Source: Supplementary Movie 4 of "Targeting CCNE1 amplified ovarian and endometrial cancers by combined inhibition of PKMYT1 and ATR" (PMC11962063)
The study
The authors test inhibitors of two cell-cycle checkpoint kinases, PKMYT1 (RP-6306) and ATR (RP-3500), alone and together, in human cells with normal or high levels of cyclin E1 (gene CCNE1).

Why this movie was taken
It is one of a set comparing cell lines and treatments. It shows FT282-hTERT TP53-R175H cells, an immortalised human fallopian tube line, overexpressing CCNE1 and treated with 25 nM RP-3500 alone. The single grey channel is a PCNA chromobody fused to TagRFP. It labels nuclei; the authors take PCNA puncta as a sign of active DNA replication (S phase), and use the signal to judge nuclear envelope breakdown. Line-scanning confocal, 20x objective, one field, single z-plane, one image every 10 min for 47 h. Acquired at 1.244 µm per pixel; the display scale is not stated. No clock or scale bar is visible in the frames seen.

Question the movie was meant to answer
How do these cells progress through S phase and mitosis under this treatment?

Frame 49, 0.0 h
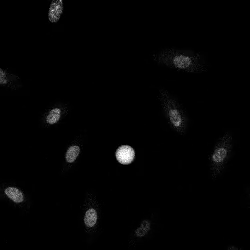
These fallopian tube cells enter S phase under excess cyclin E1, which activates CDK2; in this same line it causes early S-phase accumulation and replication stress (PMC9046089). Mutant p53 weakens the G1 arrest that might otherwise stop them. ATR normally senses stalled forks and, through CHK1, limits origin firing and holds back CDK1 until replication is finished. RP-3500 removes that restraint, but PKMYT1, uninhibited here, can still phosphorylate CDK1 and delay mitosis. The movie therefore asks whether cells losing ATR alone still complete S phase and divide in order.

Filming began 6.7 h before this frame, and cells have already divided. Two right-hand cells lost coarse PCNA puncta, rounded just over an hour later and split within about 30 min; their daughters are the right-hand nuclei with much cytoplasmic chromobody, so early G1 nuclei probably hold little PCNA. (Frame labels run about 16% long; durations here count the 10-min images.)

The bright round central cell is probably mitotic: it carried coarse puncta until about half an hour before it rounded and lost its nuclear boundary, so it had almost no G2. Whether it divides will decide. The rest are mostly interphase, with intact oval nuclei and dark gaps that are probably nucleoli. The top-edge nucleus is the most granular, as in active replication.

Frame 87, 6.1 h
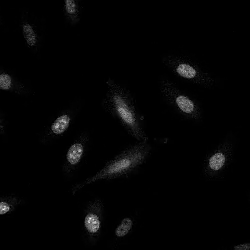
The rounded cell was mitotic: it divides about 40 min after rounding, its surface blebbing, and two daughters flatten and spread by 2.1 h. Each regains only a brighter, soft-edged centre in chromobody-rich cytoplasm, as expected if early G1 nuclei hold little PCNA; the unusually high expression also blurs any nuclear rim.

The granular cell at the top edge gives the most telling sequence. Its coarse PCNA spots are still visible at about 1.5 h and have evened out by 1.8 h; the nuclear boundary is gone by 2.7 h, the cell is round at 2.9 h, and two daughters follow. It was therefore in late S phase, with a G2 of about an hour. Loss of ATR's hold on CDK1 could explain that, but this movie has no untreated comparison.

Elsewhere, several left-hand and lower nuclei develop coarse, bright puncta, consistent with progress into later S phase. The two upper-right nuclei, sisters born before the first labelled frame, enlarge and brighten relative to their cytoplasm, so they are probably moving from G1 toward S. So far, ATR inhibition has not blocked replication or division.

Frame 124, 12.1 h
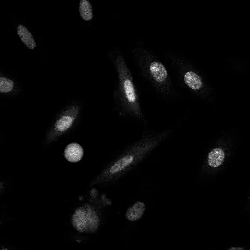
Several left-hand and lower cells are now running from late S phase into mitosis with very little gap. The lower cell still carries coarse PCNA puncta at 9.0 h, evens out from about 9.2 h, and by 10.0 h is round, with chromobody spread evenly and no nuclear boundary. Its neighbour above follows: puncta persist until about 10.5 h, signal rises in nucleus and cytoplasm at 11.1 h, and it is round by 11.3 h. The next cell up has lost distinct puncta and gained cytoplasmic signal, so it is probably in G2. G2 in the two rounded cells therefore lasts only about half an hour to an hour, as expected if CDK1 is under weak restraint, though whether replication finished is not visible.

The lower cell stays round for just over an hour, then at 11.3 h stretches into two lobed masses joined by a narrow bridge, and blebs. This is probably cytokinesis, since the earlier division also blebbed, but death remains possible.

The three right-hand nuclei develop puncta, supporting S-phase progression. The upper central daughter concentrates chromobody in a now distinct nucleus ahead of its sister, probably nearing S phase first.

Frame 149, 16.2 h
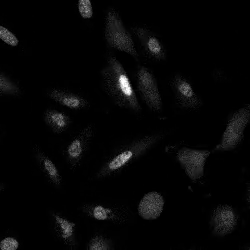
A wave of cells passes from replication through mitosis without arrest, so losing ATR alone still permits rapid, orderly S-G2-M progression here. The two-lobed lower cell was dividing, not dying: it and both left-hand cells above it leave paired daughters with reformed nuclei.

The three right-hand cells repeat the sequence. Their PCNA puncta disappear between about 12.4 and 13.4 h, nuclei turn even, and each cell loses its nuclear boundary within about 1 to 1.2 h. Rounding to cleavage takes 30 to 40 min in these three and up to about 70 min in the left-hand and lower cells, arguing against a prolonged spindle-checkpoint delay. PKMYT1 may be helping keep mitosis until after puncta fade, but this movie cannot test that.

Some daughter nuclei, notably the lower-left pair, look irregular or lobed. Missegregation of damaged or under-replicated DNA is possible, but PCNA is not a chromosome marker.

Both central sisters now accumulate nuclear PCNA, the upper most strongly, consistent with nearing or entering S. The lower central cell has rounded since 15.5 h and lost its nuclear boundary, so it is probably mitotic.

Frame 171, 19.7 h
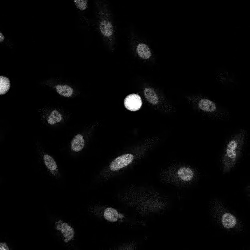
Mitosis is no longer uniformly brisk. The lower central cell stays round, without a nuclear boundary, from 15.5 to 18.4 h, blebs at 18.7 h and flattens into one broad, faint cell by 19.7 h. It spent about 2.7 h in that state, against 30 to 70 min for earlier divisions, and no daughter pair is visible. A spindle-checkpoint delay with failed division or slippage is likely, perhaps from under-replicated or damaged chromosomes, though cleavage could be out of plane. Its dim nucleus never showed a clear loss of puncta, so its S phase cannot be timed.

The upper central sister rounds at 19.4 h and loses its nuclear outline, as does a cell at the left edge by 18.7 h. If the sister is mitotic, not dying, it began about 16 h after its birth and was further into S at 16.2 h than I supposed, or is dividing prematurely; saturation hides any puncta.

Right-hand daughters rebuild nuclear PCNA signal within about two hours, entering G1. Lobed nuclei persist at lower left, and a lower neighbour keeps a small body beside its nucleus, probably a micronucleus, strengthening the case for missegregation. The top-edge nucleus shows a few bright puncta, suggesting late S.

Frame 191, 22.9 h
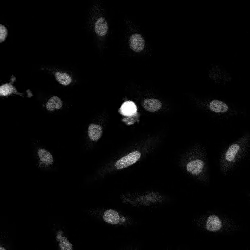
Mitosis is now failing to resolve on time in two more cells. The upper central sister stays round, with no nuclear boundary, from 19.4 to 22.3 h, blebs at 22.6 h, then pushes out a dimmer, ragged lobe by 22.9 h. The left-edge cell is round from 18.7 to 21.8 h, breaks into branched, irregular processes at 22.0 h, and draws back toward one compact body by 22.9 h. Both spend about 2.7 h round, against 30 to 70 min in earlier divisions, so the spindle checkpoint is probably held on, perhaps by damaged or under-replicated chromosomes. The left-hand and lower cells passed through similar branched, blebbing shapes while dividing successfully, so the left-edge fragments do not by themselves indicate death; both fates are open.

The broad, faint cell narrows without regaining a clear nucleus three hours after flattening, which weakens the case for normal mitotic exit, though it may lie out of plane.

Most other daughters remain in interphase; several nuclei enlarge without distinct puncta, consistent with G1 or early S. The lobed nuclei and probable micronucleus persist, so these defects outlast nuclear reassembly.

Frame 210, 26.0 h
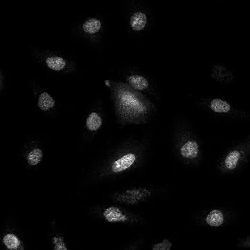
The upper central cell leaves its roughly 2.7-h mitosis without visibly dividing. It flattens from about 23.4 h and spreads as a single broad cell, with no cleavage furrow or daughter pair. By 26.0 h its chromobody is still diffuse around a brighter, ill-defined centre. Most daughters rebuilt crisp nuclei within about two hours, but this bright cell took about seven hours to show one after its own birth, so the missing rim is weak evidence of an abnormal nucleus. Mitotic slippage or failed cytokinesis remains likely because no partner appears, probably leaving a tetraploid or multinucleate cell.

The broad, faint cell has drawn in to a granular patch with a dimmer halo. That could be an irregular or multilobed nucleus, or the thin cell body itself.

The left-edge cell also respreads as a smooth, broad cell by 23.4 h before leaving view, with no daughter seen.

Meanwhile, the elongated central nucleus and the upper right-hand nucleus of the top pair develop brighter puncta by 25–26 h, consistent with active replication. The small body of the lower cell now abuts its nucleus, so it may be a lobe rather than a micronucleus.

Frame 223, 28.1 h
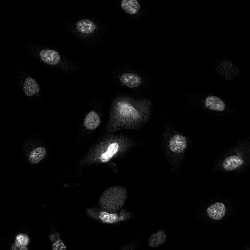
Two cells leave their interphase state abruptly, though neither is clearly dividing. The broad, faint cell, about 7.5 h after it flattened, loses its granular patch at 27.3 h, contracts, and is round by 27.8 h, filled evenly with dim chromobody. That sequence resembles nuclear breakdown, so it may be re-entering mitosis after slippage. It would be fast beside the roughly 15–17 h between divisions of neighbouring cells, but CCNE1-high cells of this line toggle between mitosis and interphase when PKMYT1 is inhibited (PMC9046089), so the timing does not exclude it. Rounding before death or detachment is also plausible.

The elongated nucleus still carries bright PCNA puncta at 27.5 h, then narrows, brightens and bends by 28.1 h as cytoplasmic signal rises. Its chromobody remains concentrated, so the envelope has probably not broken down. Premature mitotic entry during replication and nuclear condensation before death both fit.

The upper central cell's bright centre becomes more compact but gains no clear nuclear rim, leaving slippage unresolved. Several upper nuclei look more granular, consistent with S phase. The lobed lower nucleus flattens beside the rounded cell, probably squeezed by it.

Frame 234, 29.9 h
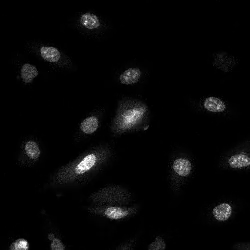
The elongated central cell was neither entering mitosis nor dying, contrary to both options I gave at 28.1 h. Its nucleus loses the bend, widens into an oval by 29.2 h and stays sharply bounded while the cell spreads. It was probably squeezed by contraction during migration. Its bright, coarse chromobody texture fits continuing S phase, though near-saturation hides detail.

The dim rounded cell also survives: it stays round for about an hour, until 28.9 h, turns ragged at 29.1 h and respreads by 29.9 h with no daughters and no nucleus in plane. A second abortive mitosis fits the loss of its granular patch as it rounded. A contracting cell fragment without a nucleus, left by an earlier failed division, is the other option and would need that patch not to have been a nucleus.

The upper central cell's bright centre lengthens and becomes more granular without a crisp rim, so slippage into an irregular nucleus remains likely but unproven. Most other cells stay in interphase, several with puncta consistent with S phase; no clear new division occurs.

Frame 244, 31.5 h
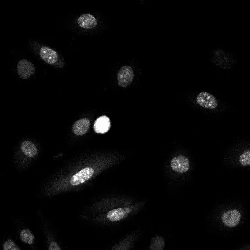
The upper central cell, whose long mitosis ended without visible division, now contracts again. Its spread cytoplasm retracts by 30.7 h, and from 30.8 h it is a saturated sphere of the same size as its first mitotic sphere. It may be re-entering mitosis about 10 h after first rounding, perhaps as a tetraploid cell, with weak restraint of CDK1. The unchanged size and smooth outline do not favour apoptotic shrinkage, but saturation hides any nuclear boundary, so contraction of a nucleated cell is also possible.

Replication continues in its neighbours. The larger upper-left nucleus gathers its signal into a few large puncta, as expected in late S, and the upper right-hand nucleus gains many. The lower-right nucleus loses its bright peripheral patches after 30.7 h and turns more even, probably nearing the end of S. The elongated cell keeps a coarse PCNA pattern, consistent with a long S phase.

The lobed lower nucleus again shows a small adjoining body, so a micronucleus remains possible. The faint cell beside it still lacks a clear nucleus.

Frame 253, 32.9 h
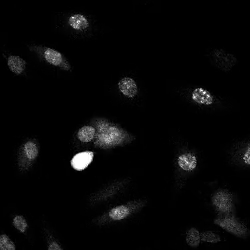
One cell completes a fast, normal-looking division while two large neighbours behave abnormally. The lower-right cell, whose PCNA pattern had evened out after 30.7 h, loses its nuclear boundary by 31.7 h, rounds, and is two daughters by 32.1 h. Its G2 lasted under an hour, and cleavage about 30 min later argues against spindle-checkpoint arrest.

The upper central sphere lasts about an hour: it expands by 32.0 h with a ragged margin and respreads as one cell without a crisp nucleus. A second abortive mitosis would resemble the toggling between mitosis and interphase reported in this line after PKMYT1 inhibition (PMC9046089), but transient contraction remains possible.

The elongated cell still has coarse PCNA puncta at 32.6 h, yet within 20 min it draws up into a smooth, saturated body larger than its former nucleus. Premature mitosis from S phase would fit weak CDK1 restraint; death or contraction also fit, since saturation hides the envelope.

The upper-left nucleus loses its large puncta by 32.9 h, probably leaving S, while the upper-right nucleus coarsens toward late S.

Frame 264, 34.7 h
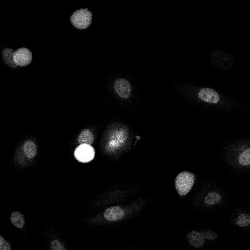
Several cells move from late S phase into mitosis after a short G2. The right-hand cell keeps coarse PCNA puncta until 33.9 h, evens out by 34.1 h, and has lost its nuclear boundary by 34.6 h, a gap of about half an hour. The top cell loses its puncta after about 33.6 h, gains cytoplasmic signal at 34.4 h, and has also lost its boundary by 34.6 h. The upper-left cell, which lost its puncta a little under an hour before breakdown, is round from 33.6 h and has not divided by 34.7 h. Weak restraint of CDK1 would explain these short gaps; whether replication finished is not visible.

The collapsed central cell becomes a smooth sphere by 33.1 h and stays so, favouring mitosis entered straight from S phase and now delayed, though death remains possible.

The lower-right daughters rebuild distinct nuclei, confirming normal exit. The upper-right nucleus loses its puncta but stays intact, so it has left S without immediately dividing. The abnormal upper central cell contracts around a brighter, still rimless core, with a small fragment beside it.

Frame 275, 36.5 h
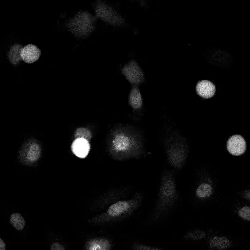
Mitosis now runs at two speeds in the same drug-treated population. Three cells divide promptly: the right-hand cell has split by 35.0 h, the top cell by 35.4 h, and the upper central nucleus, intact at 35.0 h, has lost its boundary by 35.4 h and is two daughters by 36.0 h. All three pairs flatten, so the spindle checkpoint is satisfied within about 30 to 40 min in these cells.

The upper-left cell, by contrast, has stayed round for about 2.5 h and the saturated central sphere for about 3 h, without cleavage. Unevenly distributed replication damage could explain this split, but chromosomes are not visible, and the saturated sphere could still be dying.

Mitotic entry continues: the right-edge cell loses its nuclear boundary by 35.9 h, and the upper-right cell, still nucleated at 36.2 h, is round by 36.5 h. Its puncta had gone by about 34 h, so its G2 lasted about two hours, the longest measured here; weak restraint of CDK1 does not shorten G2 equally in every cell.

The abnormal central cell respreads and its core becomes more compact, still without a clear rim.

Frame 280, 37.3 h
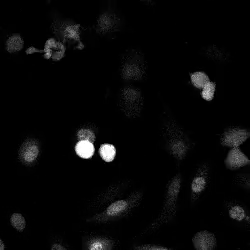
Mitosis still runs at two speeds. The right-edge cell splits by 37.0 h, about an hour after losing its nuclear boundary, and the upper-right cell by 37.3 h, about 50 min after, so both probably satisfied the spindle checkpoint promptly.

The upper-left cell stays round for about 2.8 h, then stretches into a beaded strand by 37.0 h and a ring of lobes with a thin tail by 37.3 h. This is far more disorderly than the clean cleavages around it and probably marks abortive exit or death after a prolonged mitosis. The left-edge cell respread after a similar shape, however, so its fate is open. The saturated central sphere remains round after 3.7 h, uncleaved.

The abnormal central cell collapses again within about 20 minutes, some five hours after its previous rounding. That is too soon for a full cell cycle, but toggling between mitosis and interphase without full cycles is known in this line under PKMYT1 inhibition (PMC9046089). Aborted mitosis, cortical contraction and apoptosis all remain possible.

At the lower right, a dim cell rounds and loses its nuclear outline, probably entering mitosis; two dim nuclear areas lay there before, so it may have been binucleate.

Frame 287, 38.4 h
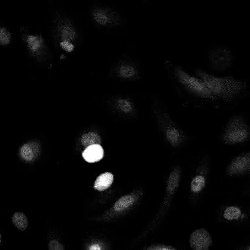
Most cells that divided promptly are now exiting mitosis normally. The upper central daughters rebuild compact, gapped nuclei by 38.4 h, about two hours after separating. The upper-right daughters spread one after the other, within about half an hour of each other, but have no clear nuclei yet; the right-edge pair also flattens.

The upper-left cell exits its 2.8-h mitosis alive: its lobes draw together by 37.8 h and it respreads around an irregular bright centre. A second ragged body beside it condenses into a small, compact mass. It could be an unequal sister, which would mean a disorderly division rather than slippage, or debris from a dying neighbour.

The saturated sphere, now round for 4.7 h, changes shape slightly but does not cleave, so prolonged arrest and death both remain possible. The collapsed abnormal cell travels more than a cell diameter as a smooth ball, then elongates at 38.4 h. Its movement shows weak adhesion, which both mitotic rounding and simple contraction would give.

The dim lower-right cell has not divided about 1.3 h after rounding. It is an even disc clearly larger than the interphase nuclei around it, so mitosis remains the likelier reading.

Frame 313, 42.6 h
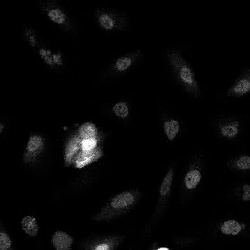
Mitotic damage is now showing up as broken nuclei and failed divisions. The upper-left cell's disorderly exit leaves several small chromobody-positive bodies instead of one nucleus, and the compact mass beside it opens into similar lobes by 39.1 h. Both persist to 42.6 h, favouring two micronucleated sisters from gross missegregation, although slow nuclear fragmentation in dying cells remains possible.

The saturated sphere stays smooth and uncleaved until 40.5 h, about 6.5 h after rounding. It then meets the mobile abnormal cell, and by 41.2 h the two form a blebbing mass that spreads into ragged sheets around a compact core. A dimmer nucleated neighbour, pressed against the sphere since about 33 h, is caught in the same mass. Slippage after prolonged arrest is likely, but death is possible and the cells' boundaries are lost.

The dim lower-right cell was mitotic: after about 1.5 h round it blebs and is two bodies by 39.1 h. The upper-right and right-edge daughters rebuild distinct nuclei, confirming normal exit. A lower-left nucleus gains puncta by 42 h, consistent with S phase, while its neighbour has rounded since 40.5 h and, still undivided two hours later, is probably another delayed mitosis.

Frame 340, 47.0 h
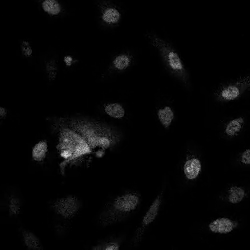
ATR-inhibited cells are still cycling at the end, alongside the failed mitoses. The lower-left cell loses its PCNA puncta between 42.6 and 42.8 h, is round by 44.1 h and is two adjoining bodies by 45.1 h, so it went from late S phase through division in about two hours. Its neighbour, round since 40.5 h, splits only at 44.6 h, after more than three hours, and its products bleb and fragment before part of it respreads: another delayed mitosis. The lower-right central nucleus gathers bright puncta from 44.9 h, consistent with advancing S phase.

The merged mass draws into three rounded bodies by 44.1 h, the dimmest probably the trapped neighbour, then respreads as a broad, dim sheet by 45.5 h. At 47.0 h it has small bright bodies but no clear nucleus. Continued contraction and spreading argue against prompt death, but nuclear recovery is not visible; slippage or disorderly division probably left micronucleated cells or anucleate fragments.

The lower micronucleated sister fades and leaves a compact, bright body from about 45 h, so nuclear condensation and death are now more likely than I suggested for it. The upper sister remains lobed and dim. ATR loss alone thus permits many quick divisions here, with a minority failing.

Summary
Excess cyclin E1 drives these cells into S phase, and inhibiting ATR should weaken the restraint that normally holds CDK1 back until replication ends. PKMYT1 remains active and may preserve some of that restraint. Frame 49, labelled 0.0 h, lies 6.7 h into the 47-h film and label intervals run about 16% long, so durations here count the 10-min images. Most cells still cycled in order. Their PCNA puncta faded, the cells rounded with loss of the nuclear boundary, and most divided 30 to 70 min later, in waves before 4 h, around 9–16 h and 32–38 h, with further divisions by 45.1 h. Daughters usually rebuilt nuclei within about two hours.

A minority failed or were delayed. Between 15.5 and 22.6 h, three cells each stayed round for about 2.7 h and respread without visible daughters. The upper-left cell, round from 33.6 h, made a disorderly exit at about 37 h, leaving two multilobed or micronucleated bodies; one was probably dying by 45 h. A central cell rounded from a punctate state at 32.9 h, stayed round for 6.5 h, then merged visually with two neighbours. A lower-left cell stayed round for over 3 h and split at 44.6 h.

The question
The movie answers partly. Under RP-3500 alone, most tracked cells finish visible S phase before mitosis, with puncta-to-breakdown gaps from about 0.4 h (the first central cell; the right-hand cell, 33.9–34.6 h) to about 2 h, most near 1 h, and divide promptly (35.0–37.3 h). The 36.5 h frame shows normal daughters beside delayed round cells. In the companion movie of untreated cells without added CCNE1, three cells showed gaps of about 1.3–2.3 h, and no measured rounding reached 1.5 h. Multi-hour rounding was common in the RP-6306 movie and occurred in a combination movie. This fits a shortened G2 and occasional mitotic delay here, but the control differs in CCNE1 as well as drug, so neither can be assigned to ATR inhibition. Only the central cell at 32.6–32.9 h is a strong candidate for mitosis directly from S phase, and saturation hides its envelope. PCNA shows neither chromosomes nor under-replicated DNA.

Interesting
First, both daughters of the cell that divided in the first labelled hour probably failed later: one in the long mitosis from 19.4 h, the other after 32.9 h. Their mother had entered mitosis only about half an hour after its last puncta, so they may have inherited shared under-replication damage, but all three were also unusually bright, so chromobody load is a rival explanation. Confidence is moderate to low. Lineage tracking against reporter level, with endogenously tagged PCNA, would test this.

Second, two cells that left long mitoses undivided rounded and respread again (27.3–29.9 h; 30.7–32.0 h and from 37.0 h). CCNE1-high cells of this line toggle between mitosis and interphase under PKMYT1 inhibition (PMC9046089), so aborted mitoses are plausible, but contraction of slipped cells or cytoplasts would look similar. The shape changes are clear, but the nuclear state is not. Z-stacks with H2B, lamin and a cyclin B1 reporter would separate these options.

Third, the two bodies left by the upper-left cell diverged: one condensed from about 45 h while the other stayed lobed and dim. Unequal chromosome inheritance could decide survival. Confidence is low. H2B imaging with a caspase reporter would test it.

